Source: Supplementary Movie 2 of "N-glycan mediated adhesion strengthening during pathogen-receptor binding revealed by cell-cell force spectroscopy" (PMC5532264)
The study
The authors use atomic force microscopy (AFM) to measure the force needed to pull a single Candida albicans yeast cell off a single host cell. They test how parts of the pathogen receptor DC-SIGN and sugars at the host cell surface affect this binding.

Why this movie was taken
It illustrates the method on CHO cells stably expressing wild-type DC-SIGN. One heat-inactivated C. albicans cell (about 4.7 µm across) is stuck with concanavalin A beneath the apex of a triangular, tipless AFM cantilever. The yeast is brought into contact with a flat part of a CHO cell, held there for about 5 s, and pulled away. In the paper's measurements the contact force was 2 nN, retraction speed 15 µm/s and temperature 37 °C. Brightfield, one panel, no fluorescent markers. The printed clock runs from 00:00:00 to 00:00:25 over 52 frames, about 0.5 s apart if read as h:min:s. Scale bar 10 µm.

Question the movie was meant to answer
How is the yeast-bearing cantilever positioned and moved relative to a CHO cell, and what visibly happens to the cell during contact and retraction?

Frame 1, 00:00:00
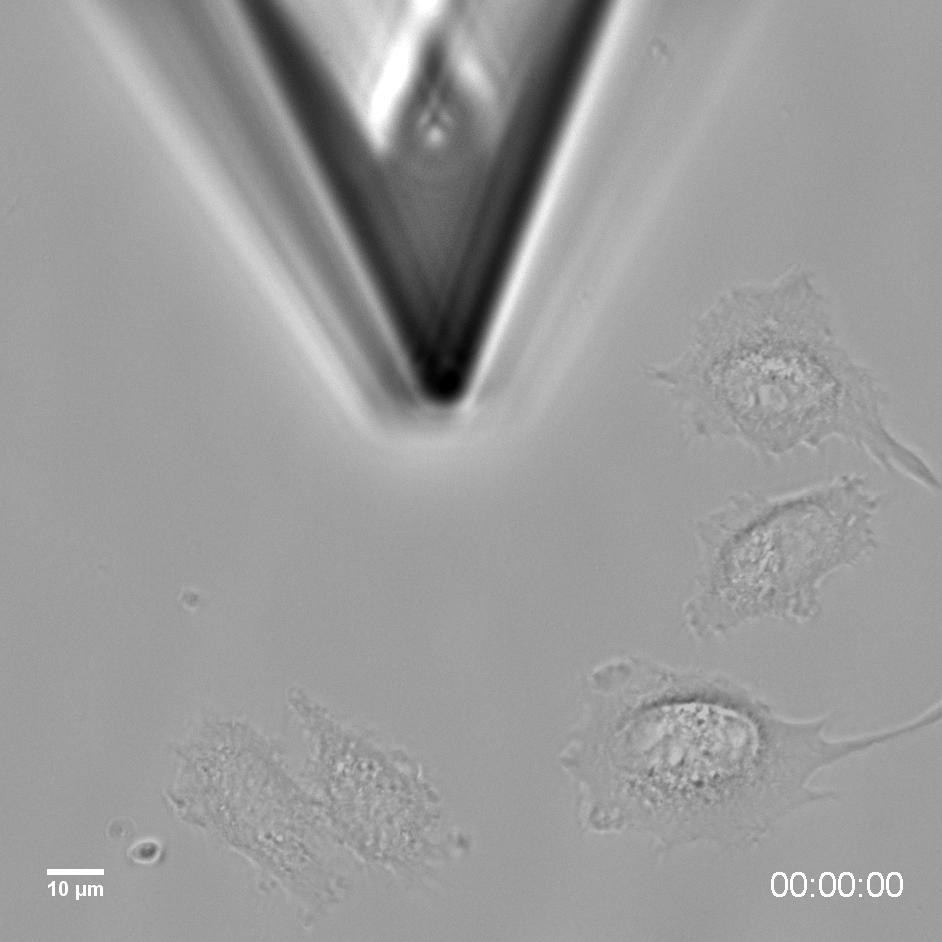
The system is a lectin-sugar bond between two cells, with a yeast as the probe and a living CHO cell as the surface. DC-SIGN is a receptor of dendritic cells and some macrophages. Known from other work, it forms tetramers whose calcium-dependent lectin domains bind mannose-rich N-linked mannan in the *Candida* wall. CHO cells normally lack it, so expressing it in them lets its contribution be measured in a simpler membrane. The heat-inactivated yeast cannot grow hyphae or respond, leaving its wall as a passive ligand surface. During the 5 s hold, receptors can bind mannan, and retraction then loads those bonds, the membrane and the cortex beneath until the cells separate.

For now the two partners are apart. The CHO cells are well spread and adherent, with granular, thicker centres around the nucleus, thin ruffled margins and, in two of them, long tapering processes. Those thin margins offer the flat contact sites the method needs. The cantilever's apex lies over cell-free substrate and is blurred while the cells are sharp, so it is held above them. The attached yeast cannot be distinguished within the dark apex. A loose body about 5 µm long beside the lower pair is probably an unattached yeast.

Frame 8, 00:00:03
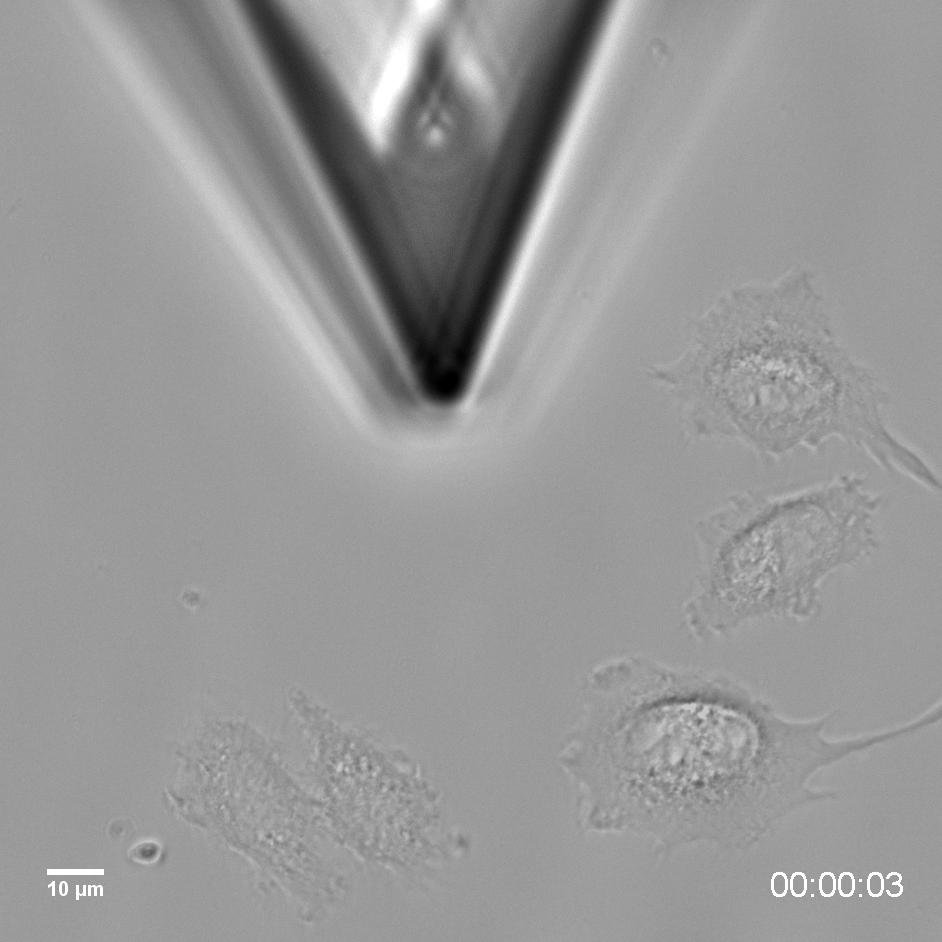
The yeast and the CHO cells are still apart, so no DC-SIGN–mannan bonds can have formed between them: lectin binding needs the two surfaces within nanometres, and the cantilever's apex remains blurred over cell-free substrate, with no detectable sideways or downward movement in these three seconds.

The CHO cells also hold their shape. Their outlines, granular perinuclear regions and long processes stay in place, and slight differences in contrast along the thin margins are too small to call protrusion or retraction. That fits a spread cell anchored by adhesions and supported by its actin cortex; in other adherent cells, edges usually advance or withdraw by micrometres over minutes, so three seconds would reveal little even if actin is turning over normally. The interval is therefore a useful no-contact baseline: a later, sudden deformation under the yeast could be attributed to the probe more confidently than to the cell's own motility.

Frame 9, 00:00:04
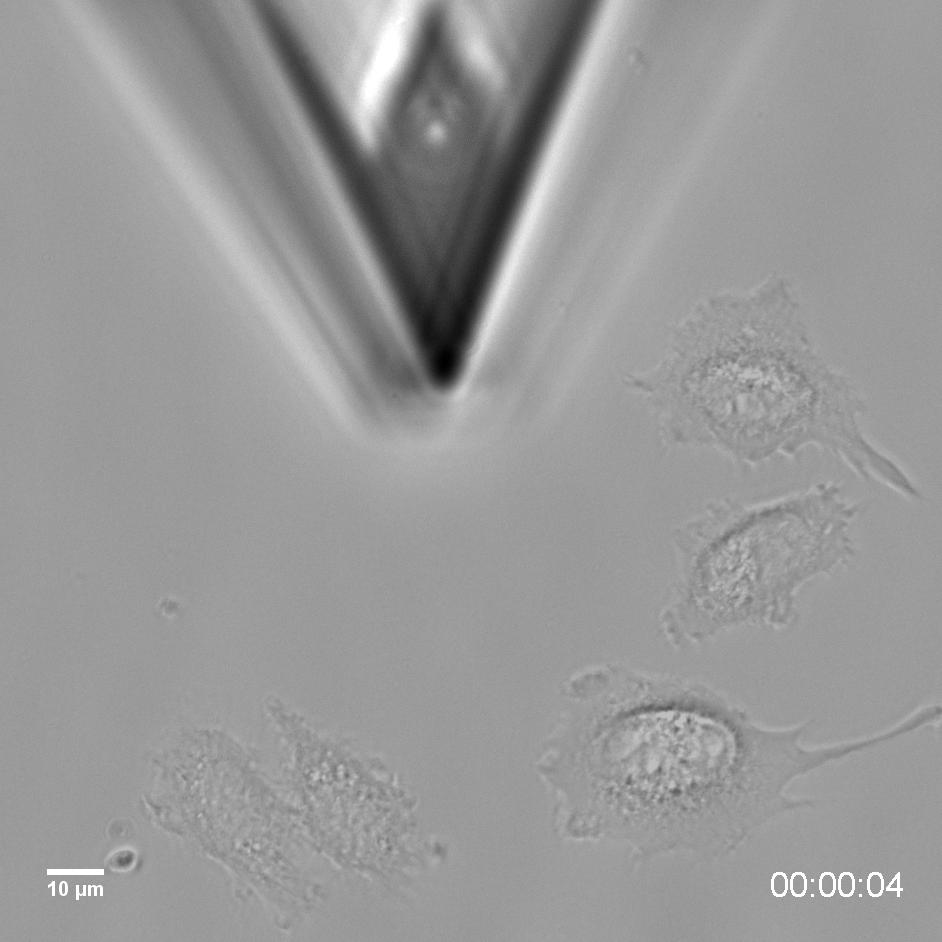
The CHO cells are being carried, not crawling: all five move about 4 µm in the same direction within about half a second, keeping their spacing and outlines. Active migration would be far slower, since CHO-like cells typically cover micrometres over minutes, and neighbours would not move in step. The dish is therefore probably being moved under the probe, bringing the group with long processes slightly closer to the apex. Ruffled margins and processes keep their form, so the adhesions hold and the motion adds no visible shear.

The loose yeast-like body travels with the cells, so it is probably settled on the substrate rather than floating.

The cantilever's apex becomes more blurred while the cells stay sharp, suggesting a change in its height, probably a lift that keeps the yeast clear of thick perinuclear regions during positioning. The yeast is still over cell-free substrate, so its mannan has not yet met DC-SIGN.

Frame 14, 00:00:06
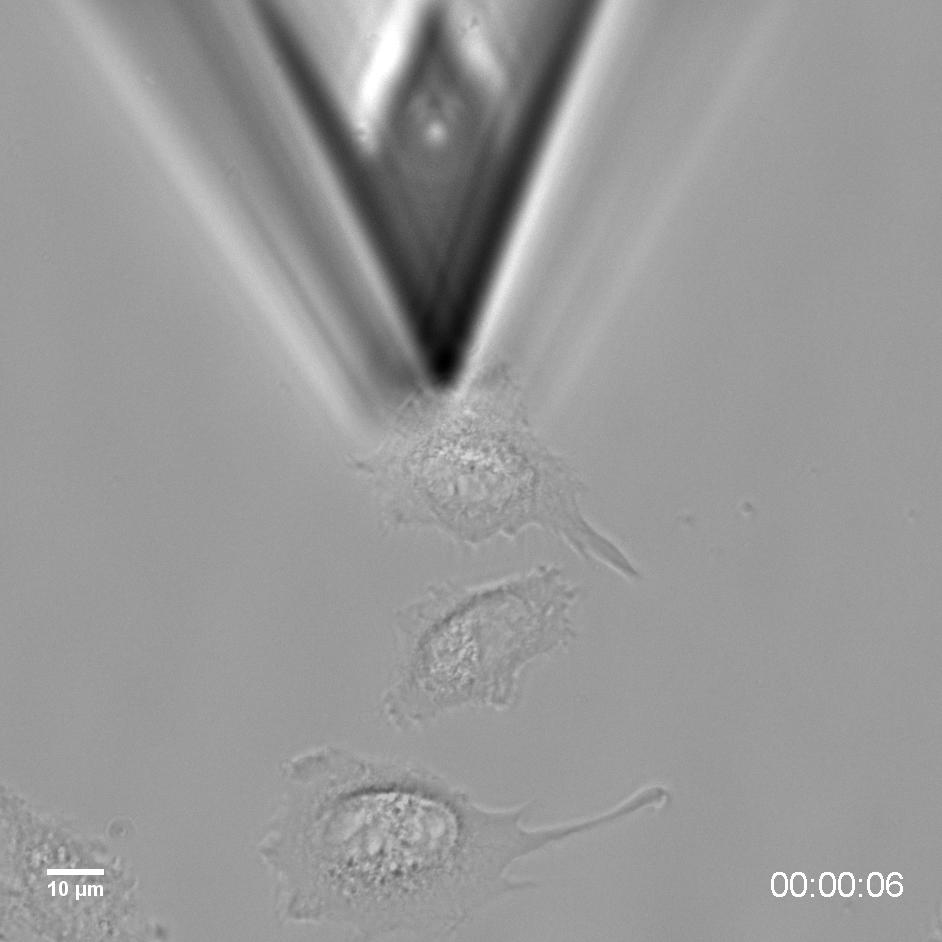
The host cell is now within reach of the yeast, but it shows no sign of having been touched. The CHO cells ride together about 50 µm in roughly 2.5 s, at a nearly steady 20 µm/s, far too fast and too uniform for crawling. This supports stage transport, and the loose yeast-like body keeps pace with them until it leaves view, so it does appear settled on the substrate.

The nearest cell's thin margin, between its nucleus and its outer edge, now lies at the cantilever apex. A flat margin should make a more reproducible contact than the thick, sloping region over the nucleus. This cell stays spread: its ruffles and tapering process neither bend nor retract, so its adhesions and cortex withstand the flow from this movement.

The apex remains blurred beside the sharp cell, and the margin is not visibly indented, so the yeast is probably still suspended above it, with its mannan out of DC-SIGN's nanometre reach.

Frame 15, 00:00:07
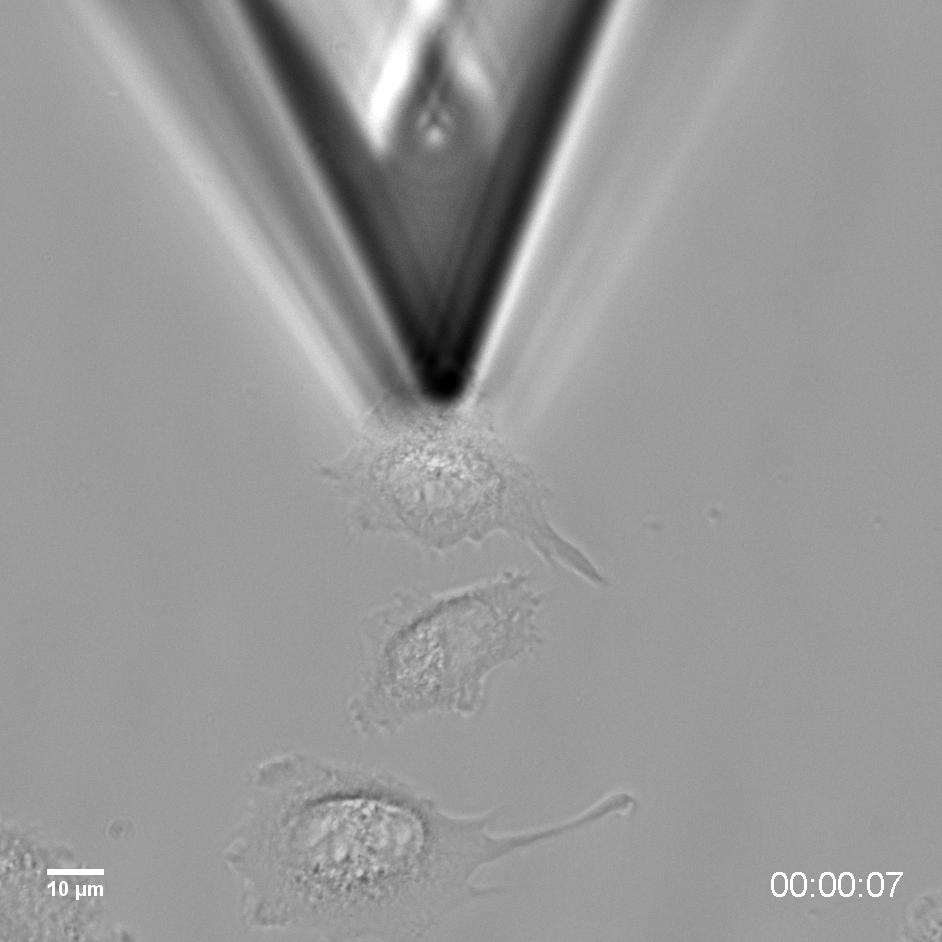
The yeast is being lined up with the host cell and lowered part of the way, but adhesion has not visibly begun. The CHO cells shift together by about 6 µm, mostly sideways, which is stage movement again. This centres the nearest cell's thin margin beneath the cantilever apex, several micrometres from the granular perinuclear region.

The apex darkens while the cells stay sharp, so the probe's height has changed. It now looks just as it did in the opening seconds over bare substrate, with the same blur and the same narrow, rounded end. The lift made for the transport has therefore probably been undone, returning the yeast to its starting height above the dish. The rounded end is the out-of-focus lever, since it looked the same before any cell was near, and it does not outline the yeast.

The host cell's margin shows no dimple or pull, and its tapering process keeps its form. If DC-SIGN were already gripping mannan while the stage moved sideways, the margin might be dragged beneath the yeast; none of that is visible.

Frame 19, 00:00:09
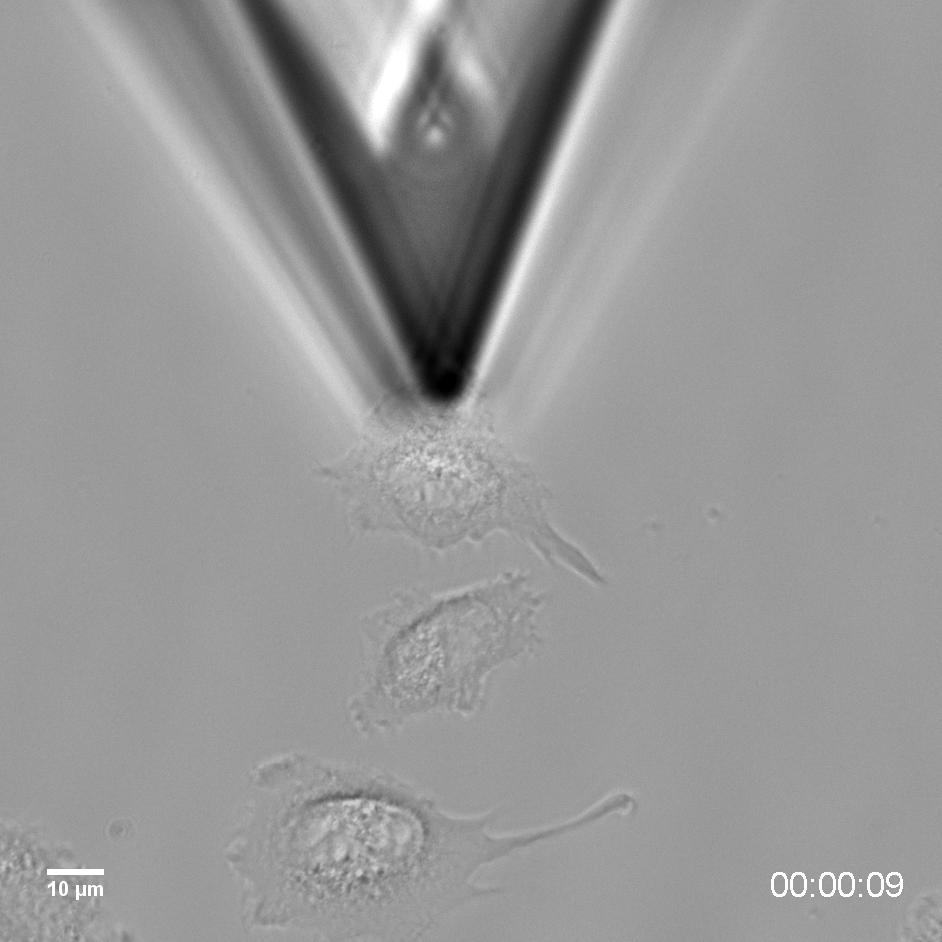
The yeast is waiting above the host cell, so DC-SIGN and mannan are probably still apart. For these two seconds the stage has stopped and the apex stays over the same thin margin with no change in darkness or blur, so I see no approach or withdrawal. The CHO cell neither ruffles toward the probe nor pulls its margin or tapering process back.

The apex is as blurred as it was in the opening seconds, when it hung over bare substrate. The probe is therefore probably parked at its starting height, and this pause is unlikely to be the 5 s hold.

A quiet cell would not by itself rule out contact. At the paper's 2 nN, a yeast this size would probably indent a soft cell (stiffness about 1 kPa) by less than a micrometre, and less on a thin margin, all hidden beneath the apex. Bonds at rest would also leave the cell's outline unchanged. Probe height is the more telling sign, and here it is still high.

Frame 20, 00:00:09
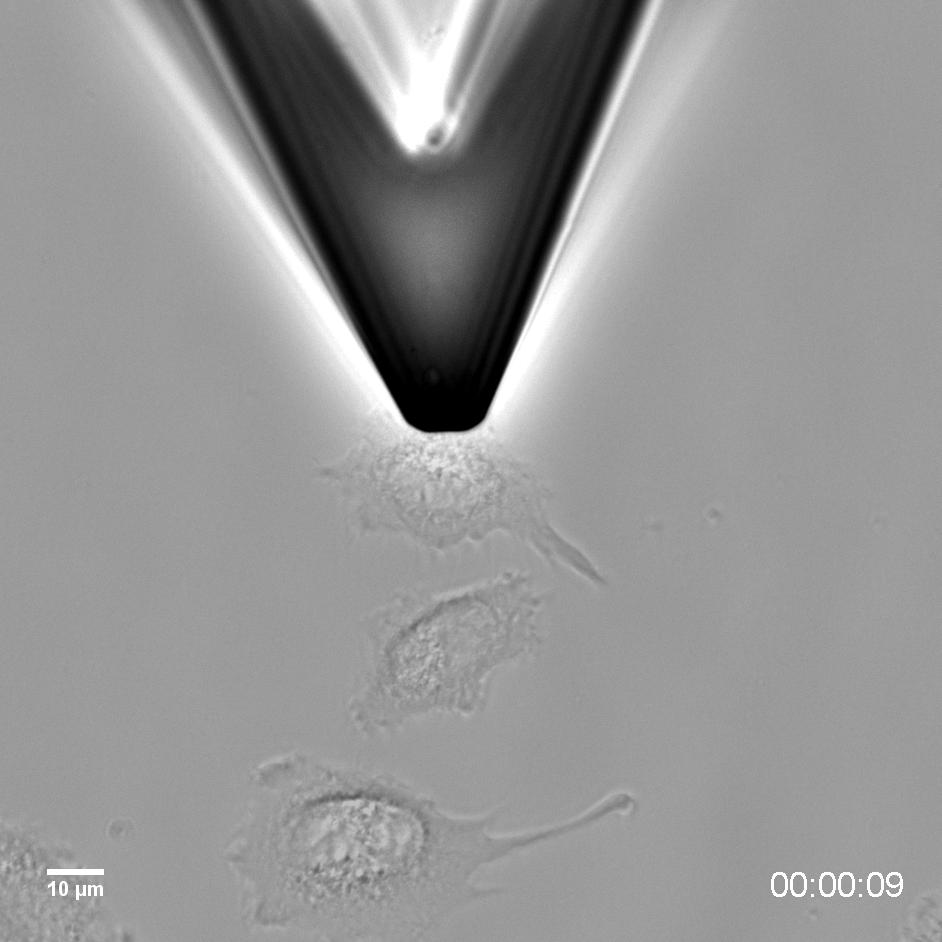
The yeast has been brought down to the host cell, so this is the first moment when DC-SIGN could plausibly meet mannan. In about half a second the cantilever's apex goes from blurred to crisp while the CHO cells stay sharp, so the probe descended to within a few micrometres of their plane. That suits a 4.7 µm yeast sandwiched between lever and membrane, but contact itself is hidden beneath the opaque apex. If they are touching, the first bonds are probably forming as receptors meet the wall.

The host cell's exposed body, ruffles and tapering process do not shift, so any load is local and small; the brighter rim beside the apex is light scattered by the lever, not a cell response.

Inside the dark apex a faint round outline about 4 µm across appears, roughly 10 µm from the lever's blunt end. It has about the size expected of the attached yeast, though a mark on the lever could look similar. If it is the yeast, contact lies well under the lever, near the outer edge of the host's margin.

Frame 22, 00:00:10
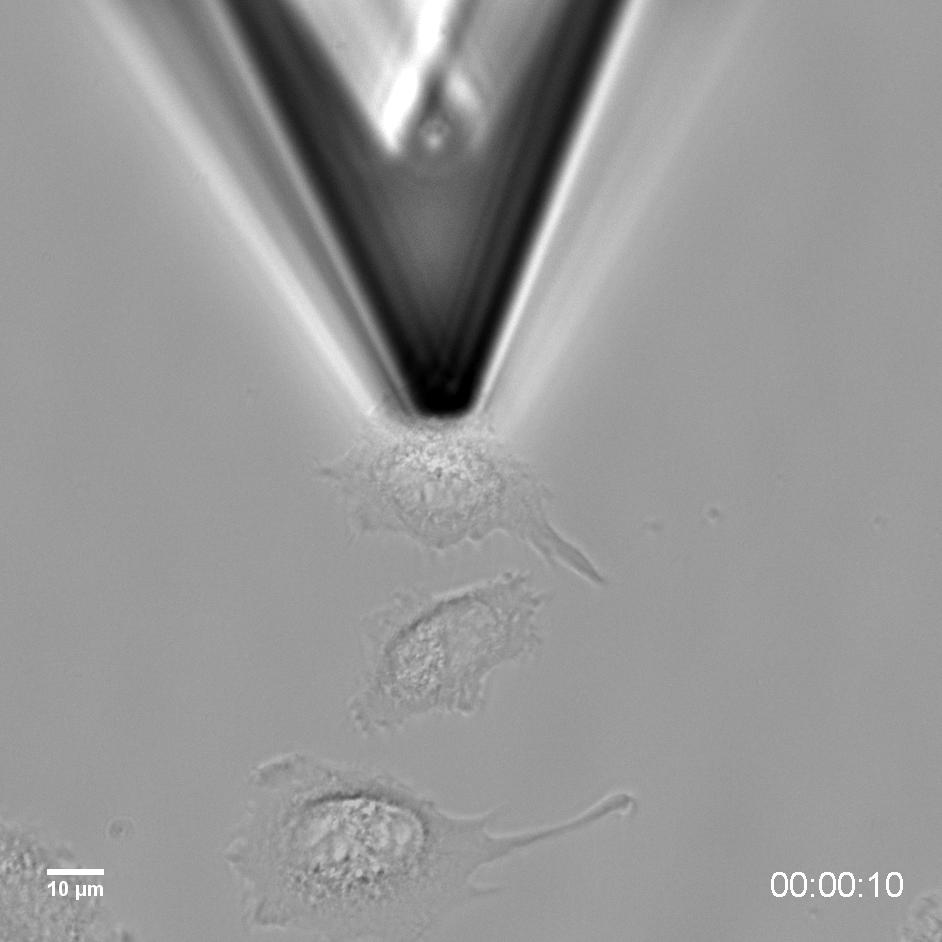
The yeast is being lifted from the host cell, so any DC-SIGN–mannan bonds formed during the touch would now be under load or broken. After staying sharp for about a second, the cantilever apex blurs within roughly half a second while the CHO cells remain in focus. A retraction at the paper's 15 µm/s could cover about 7 µm in that time, enough for such a change; bending of the lever by nanonewton forces would probably be well under a micrometre.

The host cell yields little: its nuclear region and tapering process stay put, and the margin uncovered beside the apex is not visibly drawn upward. Separation may be complete, but thin membrane tethers, which in other cells can lengthen for micrometres, would be invisible here.

The low position lasted only about a second, so this was a brief touch or near-approach, not the 5 s hold, and it left little time for bonds to accumulate.

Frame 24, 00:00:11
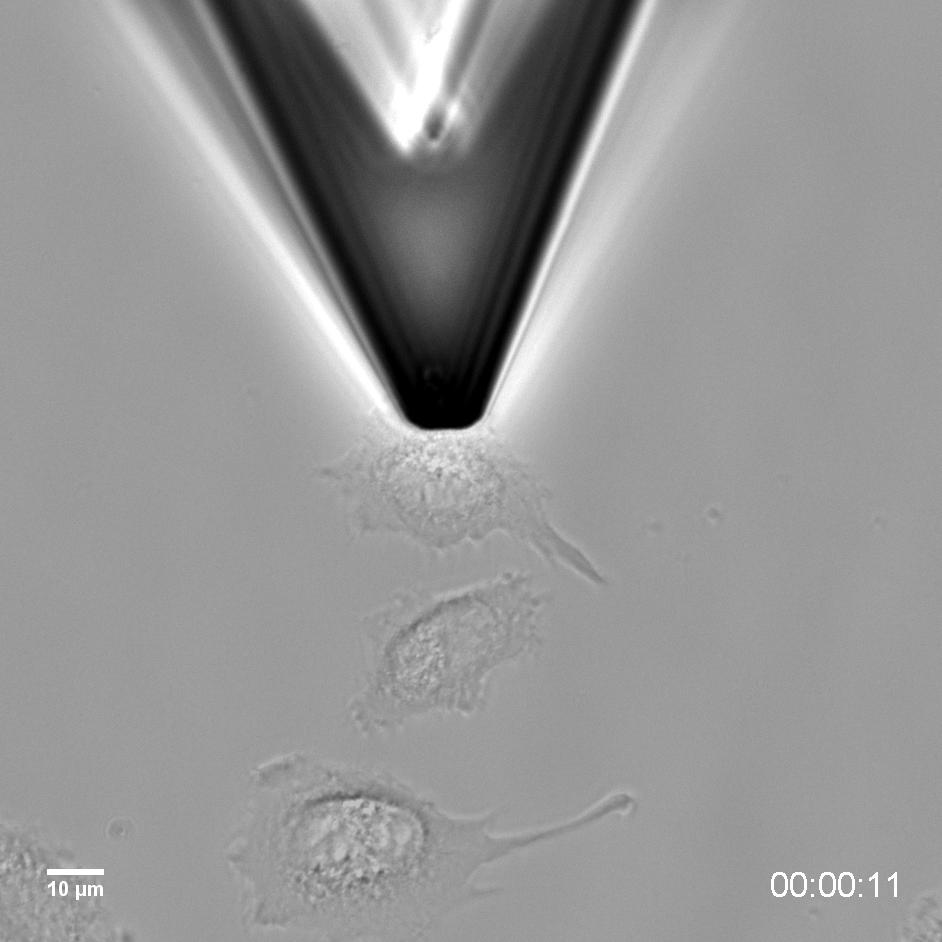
The yeast is returned to the same patch of host membrane, giving DC-SIGN a second opportunity to bind mannan. The cantilever's apex first lifts slightly further, its blur growing, then within about half a second becomes crisp and dark again while the CHO cells stay in focus and do not shift sideways. The probe, not the stage, has therefore moved. The preceding second-long dip was probably a preliminary approach to find the surface, with this descent possibly beginning the measured contact; only a sustained low position would support that.

While the probe was raised, the margin exposed around the apex kept its granular texture and outline, so the first dip left no visible pull or tear there, though the point beneath the apex stayed hidden. If the membrane was touched, it has had only about a second to relax. The nuclear region and tapering process remain still, and no new bond can be confirmed yet.

